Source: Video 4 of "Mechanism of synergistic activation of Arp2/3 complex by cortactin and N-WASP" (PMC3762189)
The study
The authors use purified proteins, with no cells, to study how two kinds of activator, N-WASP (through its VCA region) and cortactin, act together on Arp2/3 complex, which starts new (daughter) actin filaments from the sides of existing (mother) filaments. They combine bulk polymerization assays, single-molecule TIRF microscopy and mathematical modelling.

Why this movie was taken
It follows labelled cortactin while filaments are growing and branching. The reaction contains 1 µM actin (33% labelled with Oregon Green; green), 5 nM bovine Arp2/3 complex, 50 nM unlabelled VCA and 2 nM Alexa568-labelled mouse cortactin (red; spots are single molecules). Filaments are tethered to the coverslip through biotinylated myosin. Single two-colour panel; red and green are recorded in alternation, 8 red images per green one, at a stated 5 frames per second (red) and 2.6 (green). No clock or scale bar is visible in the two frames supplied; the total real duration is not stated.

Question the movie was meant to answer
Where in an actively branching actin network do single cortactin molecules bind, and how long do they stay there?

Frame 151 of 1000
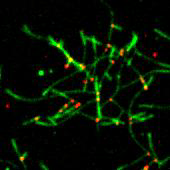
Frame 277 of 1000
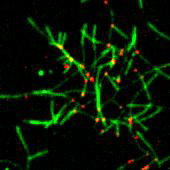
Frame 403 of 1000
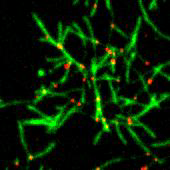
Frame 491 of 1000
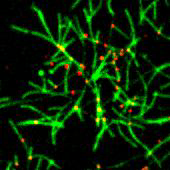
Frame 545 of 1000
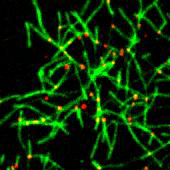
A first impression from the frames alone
One daughter grows normally, then seems to stop elongating while its neighbours keep growing. The daughter is a short stub at frame 58 and lengthens through 115, 151, 200 and 229 to about 257. Its length then looks constant by eye in 286, 314, 343, 371, 400, 428, 457, 485 and 514. Its distal end also dims, as expected if no fresh labelled actin is added, while other daughters gain long bright tips. No capping protein is listed. Possible causes are an inactive or damaged actin subunit at the barbed end, adhesion of the tip to the surface, contact with the nearby hub filament, or a tip that leaves the TIRF field. Cortactin leaves and returns at its base during the plateau, so base occupancy does not track growth. A cortactin spot sits near the tip at frame 485, too late to have caused the stop. The notes do not mention the arrest.

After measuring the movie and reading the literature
One actin branch stops growing and waving together
One actin branch grew steadily while waving about and then visibly stopped growing at about the moment its tip became fixed in place; catching on the coated glass is the likeliest but untested cause, and growth pauses on such glass are already known.

The deciding tests for the cause cannot be run here: there is no tether image, no depth signal and no low-myosin control. What follows is one daughter.

Daughters in this reaction should keep adding actin at their free barbed ends, since no capping protein was added. The first reader noticed one that did not, and the pixels confirm it. The green image changes every eighth frame, so I use green epochs. The daughter grows from 5 px at epoch 5 to about 20 px at epoch 32 (frame 257). Its slope is then -0.02 +/- 0.03 px per epoch to epoch 60, after 0.63 +/- 0.04; the best break point is epoch 32. About 2 um of expected growth is missing. All 4 neighbours with usable traces (B, C, E, H) keep growing.

The reader missed one clue. The daughter swings until epoch 31-32, after which its end stays at one place. Sideways SD falls from 3.2 to 0.48 px, against 2.6 px for growing neighbour E. At frame 393 it bows with both ends in place. A cap on a free end does not predict this. Holding of the end by the myosin-coated glass does, and I infer it at about 55%.

Several results weaken that reading. Daughter D also paused, at epochs 27-35, but it had stopped swinging about three epochs earlier, grew a little more, and later regrew without swinging. Growing B and C were fairly steady too. So steadiness does not by itself stop growth. The target's end lies 2-4 px from the hub, and F's uncertain plateau also ends at another filament, so filament contact remains possible, although the hub sweeps without moving the target's tip. Hidden growth, by tilt or along the hub, is not excluded. After epoch 66 new actin fills the gap and length cannot be judged.

At the target's base, cortactin comes and goes during growth and plateau, so it does not track the stop. The spot near the tip at frame 485 is weak. D has red signal near its tip at epochs 29-34, after its pause began.

No clear arrest this long appears in 3 other movies, in ten chosen lines. The source paper's text and Figures 2 and 6-9 do not report one. Pausing itself is known: Crevenna et al. report barbed-end pauses on tethered filaments, more with dense NEM-myosin, and continuous growth of swivelling ends. This is an ordinary event in a tethered assay, useful mainly as a caution when daughter lengths are measured.

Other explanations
(1) Contact with or capture by the neighbouring filament: about 17%. For: target tip is 2-4 px from the hub; F's plateau ends at a crossing filament. Against: the hub sweeps and bends in epochs 36-56 while the tip stays put, with an intensity dip between them in most epochs. 
(2) Inactive or photo-damaged terminal subunit or trace capping contaminant, sticking being separate: about 15%. For: long unrecovered stop; D shows settling and stopping can be separated by about 3 epochs. Against: a capped free end should keep swinging. 
(3) Growth continuing unseen, tilting out of the evanescent field or running along the hub: about 13%. For: the distal part dims, and the bright hub could hide a filament. Against: a fixed visible end with a dip beyond it; hub signal just below the contact is 1343 at epoch 32 and 1376 at epoch 60. Not excluded, since hub signal fluctuates by more than 100. 
(4) Monomer depletion or imaging change: excluded, 4 of 4 usable neighbours grow. 
(5) Cortactin-controlled arrest: not supported for the target. Growth continued without detected base cortactin (epochs 21-28) and arrest persisted with and without it. In D, red signal lies near the tip in epochs 29-34, within its pause, but after the pause began at about epoch 27; one case, and unlabelled proteins are invisible.

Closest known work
PMC4375888 (Crevenna et al., eLife 2015), opened. Same: TIRF of growing labelled actin on tether-coated glass; constant barbed-end growth with occasional pauses; NEM-myosin density strongly affects pausing probability; freely swivelling barbed ends grow continuously. It says earlier TIRF pauses (Kuhn and Pollard 2005; Fujiwara 2007) were attributed to artefacts. Differs: single filaments, not Arp2/3 daughters. Left as new: only an anecdote of one daughter whose swinging and growth stop together. Niedermayer et al. 2012 known only as cited there; not found by search. Kuhn and Pollard not found by search. PMC3762362 seen as abstract only; it concerns initiation, not later arrest.

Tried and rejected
Fixed-axis kymograph was blurred by swinging before epoch 32; replaced by axis-tracked lengths. Automatic tracing of ten neighbours often jumped to other filaments; F, G, I, J not used for rates. Steadiness as a general predictor of arrest was tested and failed: D and other growing daughters can be steady while growing. Hub brightness gave no sign of hidden growth before about epoch 60. First kymograph run on other movies failed on a code error, rerun as a check. Flat ends in two Video 1 kymographs are the image edge. Seconds are not given because the stated frame rates do not fix the green interval.

